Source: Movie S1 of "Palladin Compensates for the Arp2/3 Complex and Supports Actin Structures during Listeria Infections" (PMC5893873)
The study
Listeria monocytogenes uses the actin of its host cell to enter, move inside and spread between cells. Actin-rich structures linked to it include clouds around bacteria, comet tails and membrane protrusions called listeriopods. The authors ask what palladin, a host actin-binding and scaffolding protein, does in these structures.

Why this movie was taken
It follows palladin and actin together in live infected cells, because the structures are highly dynamic. Ptk2 (rat-kangaroo kidney epithelial) cells were cotransfected with GFP-palladin and mKate-LifeAct, infected with wild-type bacteria and imaged by fluorescence microscopy 8 h after infection. No drug or mutant is used. Three panels show the same field: left, GFP-palladin (green); middle, mKate-LifeAct, which reports actin (red); right, merge (overlap looks yellow). The bacteria carry no label of their own. White arrowheads mark bacteria-associated structures the authors point to. The clock shows minutes and seconds, 00:00 to 10:01 over 31 frames (about 20 s apart). Scale bar 10 µm.

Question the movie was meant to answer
Where and when does palladin appear relative to actin around Listeria in a living cell?

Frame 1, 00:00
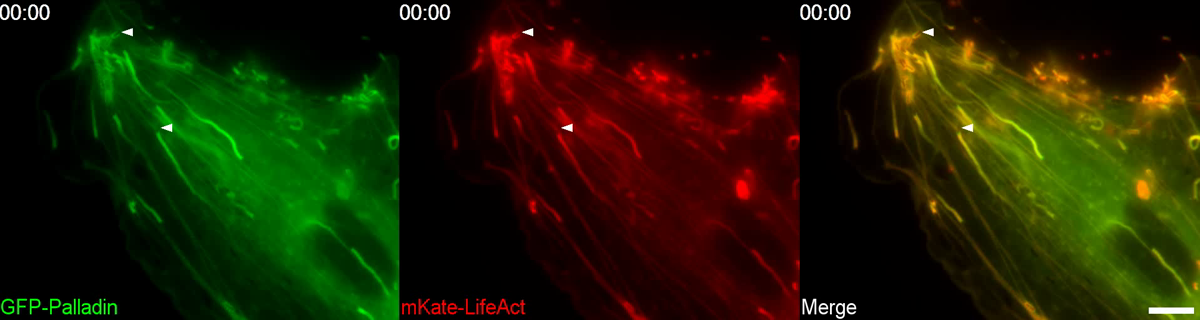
Eight hours into infection, *Listeria* has turned the Ptk2 cell's actin machinery into a motor, and palladin already accompanies actin in it. From other work, the bacterial surface protein ActA activates the host Arp2/3 complex, so filaments assemble at the bacterium and push it forward, while older filaments disassemble at the far end of the tail. Palladin normally binds and crosslinks actin in stress fibres and scaffolds partners such as VASP and α-actinin, so it could join tails by binding filaments or by being recruited with the assembly machinery.

Several long, curved streaks, brightest at one end and fading along their length, are probably comet tails. The bright end should mark the newest actin, next to an unseen bacterium. Both GFP-palladin and LifeAct label these tails, with palladin relatively strong along them. Straighter, fainter stress fibres carry both proteins too and converge on the cell's narrow end, where dense actin clusters gather, as they do along the upper margin. These clusters look richer in LifeAct relative to palladin; some may be ruffles or protrusions rather than bacterial structures.

The arrowed structure at the narrow end is different: a short, hollow outline about 2 to 3 µm long without a tail, probably a bacterium in its actin cloud. Palladin traces this outline too, but at roughly half its strength in tails relative to LifeAct.

One still cannot show direction of travel or which protein arrives first. The movie can test whether palladin appears with new actin or only decorates it later.

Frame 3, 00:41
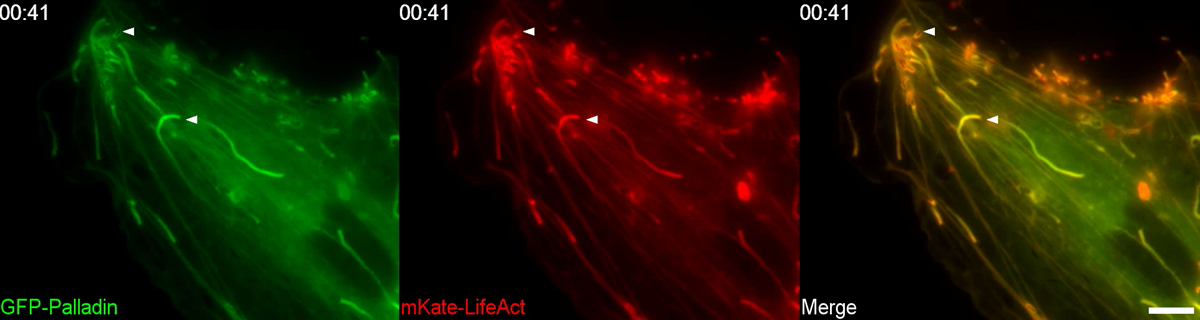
Actin assembly is now visibly driving bacteria through the cytoplasm, which confirms that the bright ends are the leading ends of comet tails. The long central tail gains about 10 µm at its front in 41 s, roughly 0.25 µm/s, within the range known for *Listeria*. Its earlier bends stay in place while its rear dims, as expected if filaments assemble behind the bacterium, remain anchored in the cytoplasm and later disassemble.

The arrowed tail in the cell body hooks sharply sideways, brightening around the bend while its older straight stretch fades. Other tails advance in different directions, so stress fibres do not dictate the route; turning probably reflects uneven actin pushing or an obstacle. At the narrow end, a curved tail emerges from the dense cluster and arcs past the arrowed outline, which itself moves less than 0.5 µm. That bacterium probably has an actin shell but no effective motor yet, and palladin remains weak there relative to LifeAct.

GFP-palladin extends to the front of each new segment alongside LifeAct, so it joins fresh actin within one 20 s interval. That argues against purely late decoration, but cannot show whether palladin or actin comes first.

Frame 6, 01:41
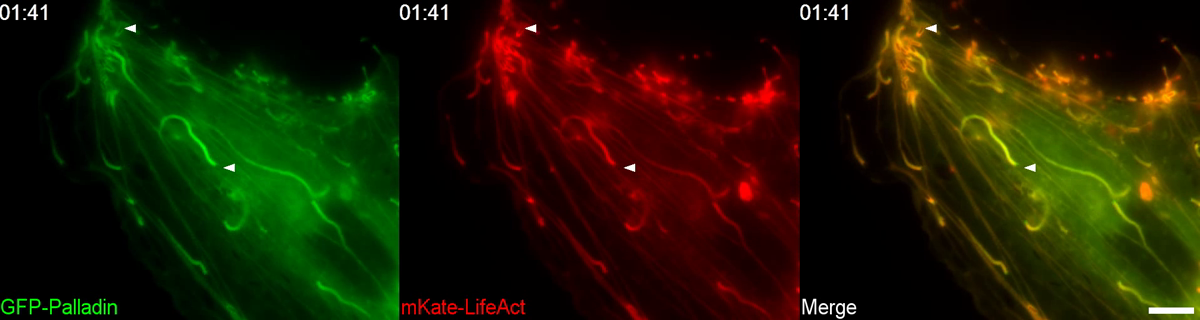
Actin assembly keeps pushing the bacteria at a nearly steady pace, and palladin extends with every new stretch of tail. The arrowed tail in the cell body completes its hook and lengthens by about 13 µm in 60 s (about 0.22 µm/s), while its bend stays anchored. The central tail also advances, then turns sharply where a second tail arrives from the opposite direction. Its bacterium probably met that bacterium or its actin, although the two could lie at different depths. Near the arrowed tail, a hazy patch containing both proteins gives rise to a new curved tail, perhaps a bacterium breaking out of its actin cloud or one rising into focus.

Much slower events occur elsewhere. Beside a LifeAct-rich cluster at the upper margin, two thin processes with bright tips lengthen outward by only 1 to 1.5 µm in 60 s (about 0.02 µm/s), probably listeriopods pushing against membrane. Palladin reaches their tips, but at roughly half its level in tails relative to LifeAct. At the narrow end, the outlined bacterium still has not left; LifeAct brightens at one pole without a matching rise in palladin.

Older tail segments lose LifeAct while palladin stays relatively prominent, so palladin may linger briefly on ageing filaments. Palladin slightly leads actin at some tips, but sequential exposure of moving tails could produce that offset.

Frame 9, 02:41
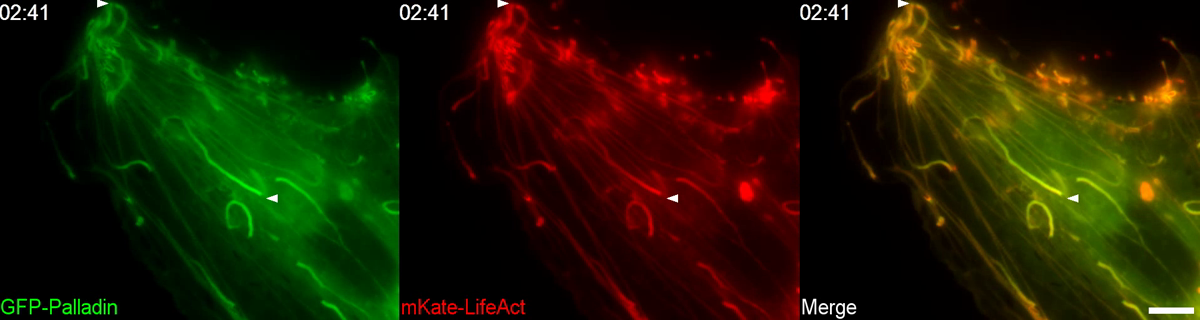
A stationary bacterium now starts its actin motor, and palladin rises as it does. At the narrow end, the arrowed outline fills into a solid bar of palladin and LifeAct by 02:01, then moves off at about 4 µm in 20 s, leaving a curved tail by 02:21. Palladin signal nearly doubles as the bar forms and climbs further in the tail, doubling its ratio to LifeAct relative to the immobile stage. Palladin is therefore sparse on the actin shell and enriched once a tail forms, although the step is too coarse to order the two proteins. The tail then curves out of the cluster and along the cell margin, but I cannot call it a listeriopod yet.

The two thin processes at the upper margin are better candidates: each extends about 1.5 µm more in 60 s, with palladin still low relative to LifeAct.

The arrowed tail in the cell body adds about 4 µm in each 20 s step (0.2 µm/s). Its abandoned hook fades more completely in LifeAct than in palladin. The tail that emerged near the hazy patch curls through a nearly complete loop about 5 µm wide, then straightens; off-centre pushing could explain this tight turning better than an obstacle. The opposing tail passes through the central tail's old path without being deflected, which weakens my collision explanation.

A stationary, dense LifeAct body carries comparatively little palladin, so palladin enrichment in tails probably does not simply follow actin density.

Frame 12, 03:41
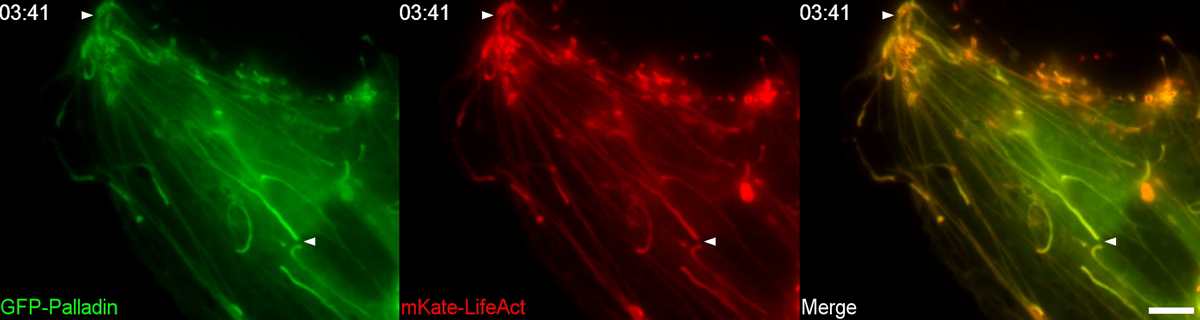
Each bacterium's actin motor now behaves differently, although all share the same cytoplasm. The arrowed tail in the cell body still gains about 4 µm per 20 s, while the once-looped tail, after a straighter run, curls inward again, slows from about 3 µm to roughly 1 µm per 20 s and dims in LifeAct. Its filament assembly is probably waning locally, though loss of focus could contribute to the dimming.

An opposing tail stalls and fades where it meets the arrowed tail's track, and another hooks sharply just ahead of the arrowed bacterium. Physical interference is therefore plausible again at these sites, but depth remains unresolved.

Along the narrow end, the other arrowed bacterium travels more slowly around the cell margin, without a clear protrusion. At the upper margin, one thin process stops lengthening by about 03:21, roughly 4 µm beyond its starting tip position, while its neighbour extends to a bright spot outside the margin. Resistance from membrane could stop the first.

Beside the stationary LifeAct-rich body, a curved streak carrying palladin and LifeAct in tail-like proportions appears, perhaps a new tail or a passing one. GFP-palladin reaches the growing fronts and hooks in the same frames as LifeAct, so recruitment still follows assembly closely, with no resolvable order.

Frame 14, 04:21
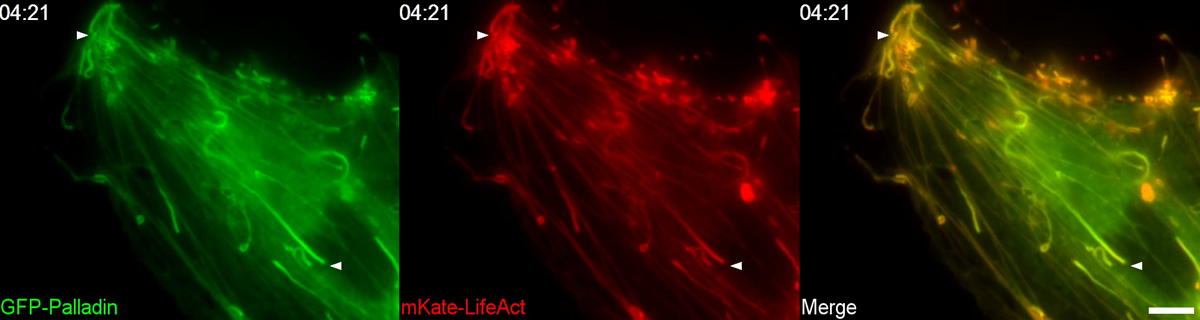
Each bacterium's direction seems to depend mainly on how its own actin pushes it. The arrowed bacterium still builds about 4 µm of tail per 20 s (0.19 µm/s) and runs straight past the hooked tail ahead, so that neighbour did not block it. The hooked bacterium makes a U-turn within about 2 µm and then heads alongside the arrowed one, while the slowed tail winds its front into a tiny ring. Probably, unevenly placed filaments turn these bacteria, though a local obstacle could still trigger a bend.

The streak beside the LifeAct-rich body lengthens into an arch at about 4 µm per 20 s, confirming a growing tail. Closer to the narrow end, well away from the earlier hazy patch, a spot carrying both proteins becomes a hooked tail. In both structures palladin and LifeAct start in similar proportion, and palladin becomes relatively stronger by 04:21, mainly because LifeAct drops. Palladin is therefore present from a tail's first appearance and gains prominence over the next 20 to 40 s, although GFP signal also brightens somewhat across the cell.

At the narrow end, the arrowed bacterium creeps around the cluster at roughly half the speed, perhaps slowed by crowded actin.

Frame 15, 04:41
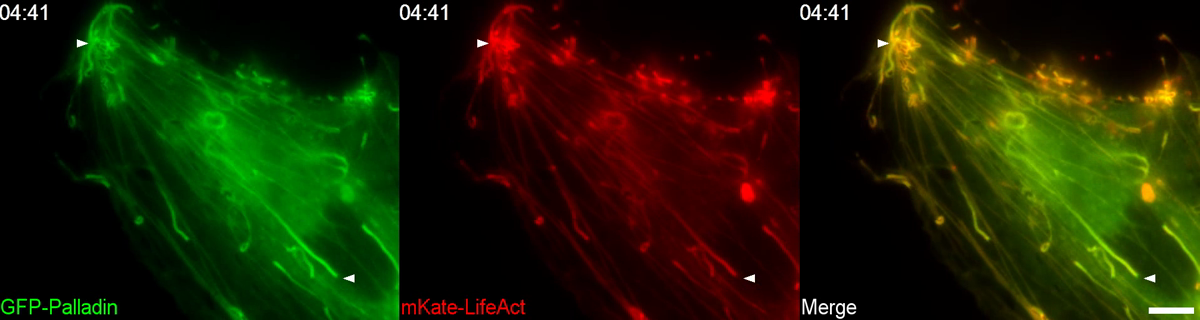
Filament assembly is now clearly set separately at each bacterium. The arrowed bacterium in the cell body still builds about 4 µm of tail in 20 s, while the U-turned one beside it gains only 2 to 3 µm and veers away from its course. The tail just below them does not advance at all, and the tiny ring stays put. Bacteria a few micrometres apart share the same actin pool, so local filament nucleation, crowding or drag probably sets their speeds.

Between the narrow end and the cell centre, the new hook closes into a ring about 5 µm wide. This is close to the earlier loop's size and again fits off-centre pushing.

GFP-palladin fills the arrowed tail's new tip alongside LifeAct, with no resolvable order. The arch beside the LifeAct-rich body stops lengthening clearly, and its descending limb loses palladin as well as LifeAct. Unless it left focus, palladin's lingering on ageing filaments is therefore limited.

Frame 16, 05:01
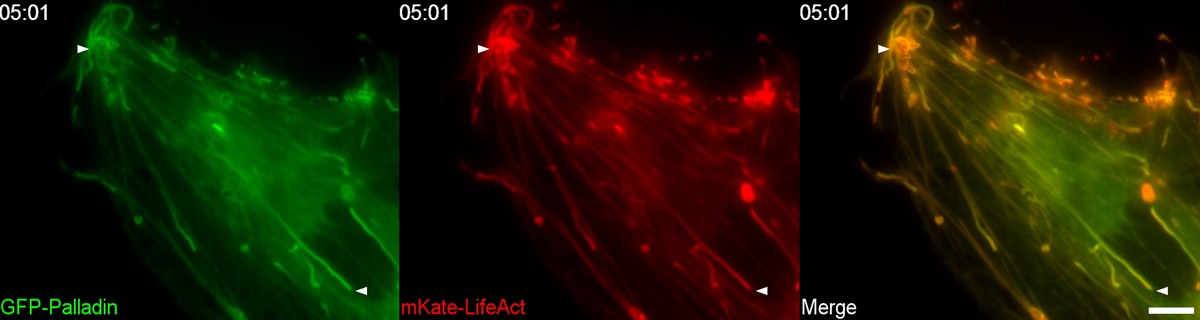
Actin assembly moves to a new site at the ring between the narrow end and the cell centre. A short bar about 2.5 µm long, rich in palladin and also carrying LifeAct, appears at the ring's lower side as the rest of the ring fades in both channels. Probably its bacterium is still circling or leaving the loop on fresh filaments, with the older ones disassembling. Palladin fades along with the ring, so its lingering is again limited, although the GFP signal also drops by about a quarter across the whole cell in this step and exaggerates the loss.

The arrowed bacterium in the cell body still builds 4 to 5 µm of tail in 20 s. A tail lower in the cell extends about 5 µm toward the stationary LifeAct-rich body, with palladin and LifeAct at its front. The tiny ring condenses into a compact spot without advancing, and the tail leading to it fades, so that bacterium has probably stalled.

At the narrow end, the tracked position creeps only 1 to 1.5 µm.

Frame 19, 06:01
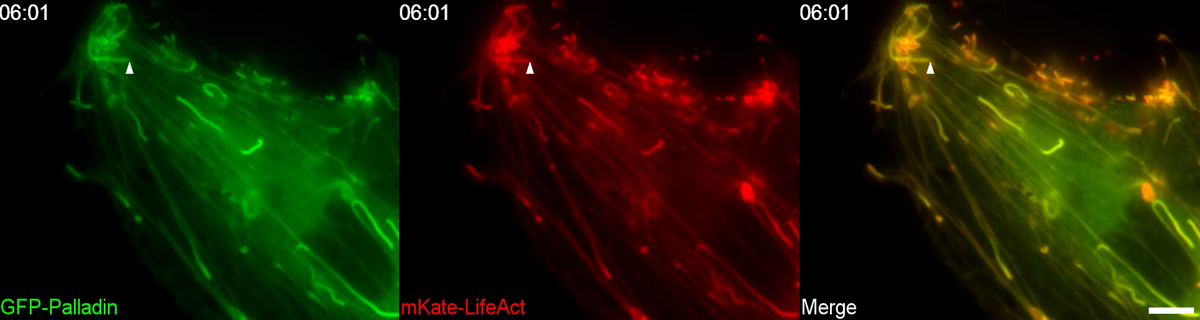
Bacteria are being propelled out of the places that held or turned them, and palladin appears as soon as their new tails do. At the narrow end, the arrowed bacterium creeps about 2 µm, rounds the base of the cluster, then heads back into the cell body at about 4.5 µm per 20 s. This doubling of speed fits relief from crowded actin. Its path leads inward, so this is not a listeriopod.

The bar beside the fading ring lengthens toward the narrow end at about 3 µm per 20 s, so its bacterium was leaving. A separate tail curls into a small loop several micrometres from the ring's site. At the original hazy patch, a blurred loop containing both proteins reappears, perhaps an actin cloud or a circling bacterium below focus.

Near the cell centre, a spot carrying both proteins appears at 05:41 and becomes a hooked tail 5 to 6 µm long by 06:01, with palladin especially strong. Onset of motility or a rise into focus could explain it; either way, palladin does not lag detectably.

The tail approaching the LifeAct-rich body makes a U-turn beside it and returns at about 0.27 µm/s. The body may have deflected it, though off-centre pushing could do the same.

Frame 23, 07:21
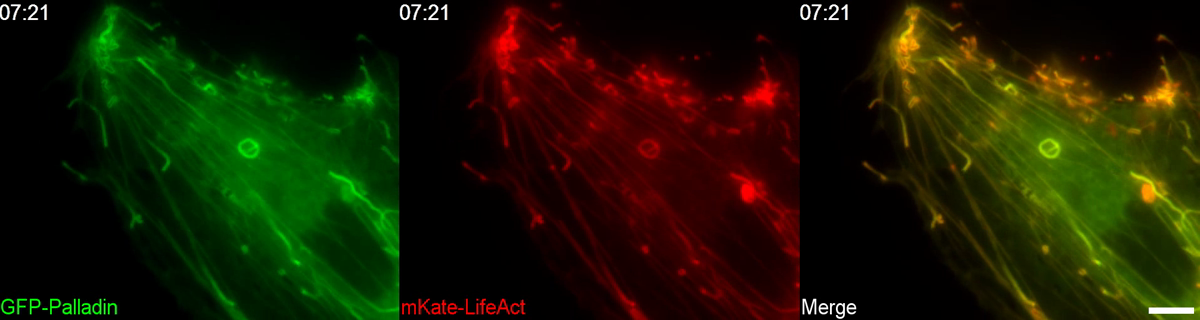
Unbalanced actin pushing probably traps one bacterium in a circle. Near the cell centre, the hooked tail curls round and closes into a ring about 4.5 µm wide by 07:01, roughly 14 µm of path in a minute (about 0.23 µm/s), with no obvious obstacle. The original segment persists as a chord across the ring in both palladin and LifeAct. By 07:21 no front stands out and the ring has begun to tighten, so I cannot tell continued circling from stalling.

From the hazy patch, a tail draws out away from the narrow end at 4 to 5 µm per 20 s, with both proteins at its tip. A cloud-like patch thus gives rise to a motile, palladin-containing tail, or a circling bacterium has risen into focus. At the upper margin, another tail crosses the LifeAct-rich cluster, carries palladin out alongside the older thin process and turns sideways by 07:21, while that process itself stays still.

The arrowed bacterium's escape from the narrow end does not last: its front gains about 3.5, then 2 µm per 20 s as its tail dims. The tail that began as a bar at the earlier ring approaches at about 3.5 µm per 20 s and reaches its track by 07:21. The arrowed motor probably weakened first, since it slowed before they met. Its tip looks LifeAct-rich at 06:21 and 06:41, so palladin may trail actin here, although nearby actin clusters could mimic this.

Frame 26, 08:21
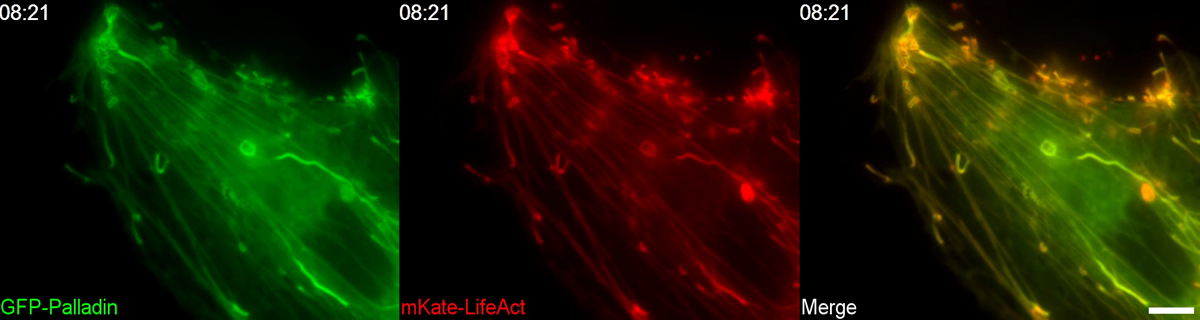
Actin assembly drives two bacteria in opposite directions at similar speeds, so each motor appears self-contained. The tail leaving the LifeAct-rich body gains about 13 µm in 60 s (0.22 µm/s), bending on its way toward the ring. Farther down the cell, the bacterium that came out of the hazy patch brightens at its front and continues away from the narrow end at 4 to 6 µm per 20 s. Palladin fills both new stretches immediately. It leads LifeAct by about 0.3 µm at the second tip but not measurably at the first, an offset worth under 2 s of travel that sequential exposure or focus could explain.

The bacterium that left the earlier ring now advances only about 2 µm per 20 s as its tail merges with the narrow-end cluster, again fitting slowing by crowded actin. A nearby hooked tail turns back into a narrow U. The tail that left the upper margin extends sideways slowly beyond the LifeAct-rich cluster, with palladin along it.

The ring shrinks from about 4.5 to 3.5 µm and dims in both channels together, with its chord still visible. That qualifies my view of the tails as firmly anchored: crosslinked filaments may be contracting or disassembling at the outer edge, or a circling bacterium may be rebuilding the ring more tightly. No distinct moving front separates these.

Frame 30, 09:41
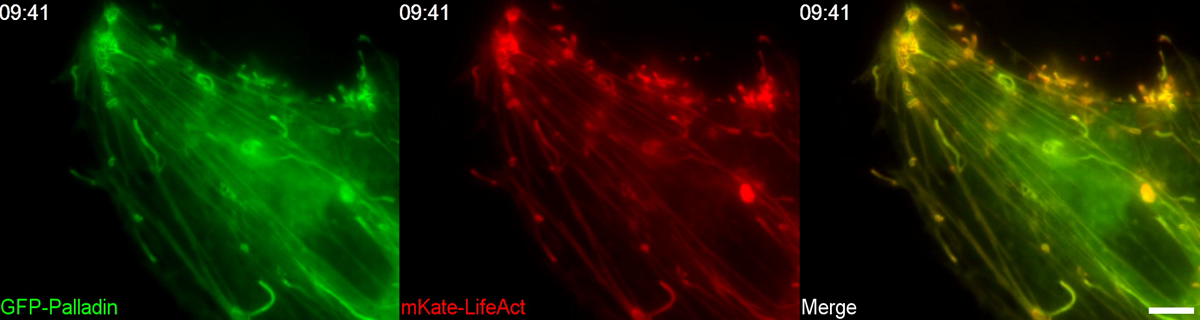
Bacteria move on while their abandoned tails disassemble, and palladin leaves with the ageing actin, only slightly behind it. The tail that left the LifeAct-rich body stops showing a sharp front and ends in haze beside the ring, so its bacterium probably left focus. By 09:41 its older stretch has lost roughly two-thirds of its signal in both channels, with palladin remaining a little stronger. The outward-moving tail low in the cell fades in both channels.

Elsewhere assembly continues. At the lower margin, a tail emerges from an actin cluster and curls into a wide hook at about 3 to 6 µm per 20 s, with both proteins in each new segment. The narrow-U tail escapes toward the narrow end. A palladin spot above the central tail grows to about 5 µm, slowing. At the upper margin, the tail that had pushed outward curls into a small ring 2 to 3 µm wide, so it too turns rather than forming a long protrusion.

A bar appears on the ring by 09:01 and persists, perhaps renewed assembly there. The LifeAct-rich body brightens in palladin, but its surroundings brighten in the same proportion, so this does not show palladin joining existing actin; a focus or signal change is enough to explain it.

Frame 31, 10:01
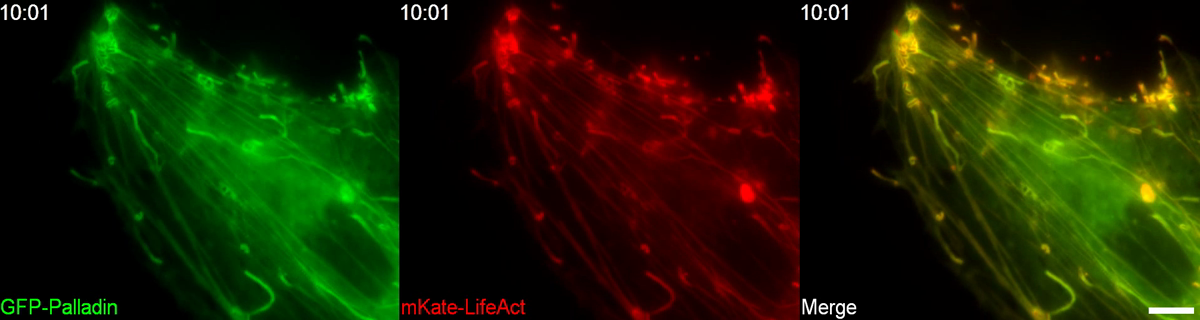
Actin assembly has carried a bacterium past the ring: a tail emerges from the haze on its far side, gains about 4.5 µm in 20 s (0.22 µm/s) and heads toward the narrow end. Its course and speed match those of the tail that lost its sharp front there, so that bacterium probably passed through at another depth and returned to focus. The ring and its bar stay in place. Palladin is strong to the new tip, while LifeAct is weaker.

The lower-margin hook adds about 4 µm in both channels. The tail above the ring gains about 2.5 µm as it turns, and the former U-tail about 2 µm. Two short curls hardly move, so motility remains individual to each bacterium.

Palladin thus marks growing tails as soon as they are visible, as well as older tails, clusters and stress fibres. The 20 s steps cannot order palladin and actin recruitment, and without a perturbation the movie cannot show that palladin is required.

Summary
*Listeria* drives itself through the Ptk2 cytoplasm by having host actin assemble behind it. From other work, ActA on the bacterium activates Arp2/3, and older filaments disassemble at the tail's rear. Here, GFP-palladin and LifeAct already share comet tails and stress fibres at 00:00. By 00:41 the tails lengthen at their bright ends while their earlier bends stay in place and fade. The arrowed tail in the cell body builds about 0.2 µm/s through 05:01, while neighbours stall, U-turn or loop, so propulsion is set locally at each bacterium. At the narrow end, the other arrowed structure is a hollow outline, probably a bacterium in its actin cloud. It barely moves until 01:41, becomes a solid bar at 02:01 and a moving tail by 02:21, then circles the dense cluster and slows again by 06:41. At the upper margin, two thin processes extend at only about 0.02 µm/s and stop by about 04:00; the authors' cropped companion movie labels them as forming listeriopods. A hooked tail closes into a ring by 07:01 and shrinks by 08:21. At 10:01 new tails still grow, while most early tails have gone.

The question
The movie answers this partly. Palladin lies along whole comet tails, including the growing front, and on stress fibres and dense actin clusters (00:00, 02:41, 04:41, 10:01). On the outline around the immobile bacterium it is present but sparse: its ratio to LifeAct is about half that in tails or less, and doubles when the tail forms (01:41 to 02:21). In the two slow margin processes palladin is again about half as strong relative to LifeAct as in tails. The authors describe palladin as shed during listeriopod formation; low palladin agrees, but the ratio is already low at 00:00 and the shafts dim in both channels, so I cannot separate shedding from general thinning here. When is only bounded: palladin is present as soon as a new tail segment is visible (00:41, 04:21, 06:01), so any lag is under about 20 s. Tip offsets of up to about 0.3 µm differ between tails and could come from sequential exposure. Whether palladin is needed cannot be judged without perturbing it, although later work reports that palladin can compensate for Arp2/3 in *Listeria* tails (PMC12585726).

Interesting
1. Tails repeatedly curl into loops about 2 to 5 µm wide (02:41, 04:41, 07:21, 09:41). Off-centre pushing, perhaps from uneven ActA, could cause this. I am sure of the loops, but only moderately of the cause. Test: image labelled bacteria and ActA in 3D, and compare curvature after palladin depletion.

2. The palladin-to-LifeAct ratio differs between structures: about 1 in tails, and roughly half that on the outlined bacterium, margin clusters and slow processes. Palladin may prefer the crosslinked filaments of a tail or partners such as VASP. Confidence is moderate: the contrast persists through the movie, but the onset of tail formation was followed closely in one bacterium, and focus affects ratios. Test: ratio imaging of many cloud-to-tail and tail-to-listeriopod transitions with a neutral volume marker and labelled bacteria, using palladin mutants lacking actin or VASP binding.

3. Palladin leaves ageing tails slightly after LifeAct. Across many tail positions, palladin is at about 64% of its starting signal after 40 s and LifeAct at about 49%, but both are near 20% by 100 s. Palladin might briefly stabilise filaments, or LifeAct may detect sparse actin poorly. I am fairly sure of the small difference, but not of its cause. Test: swap the fluorophores, use labelled actin, and measure tail lifetime with and without palladin.

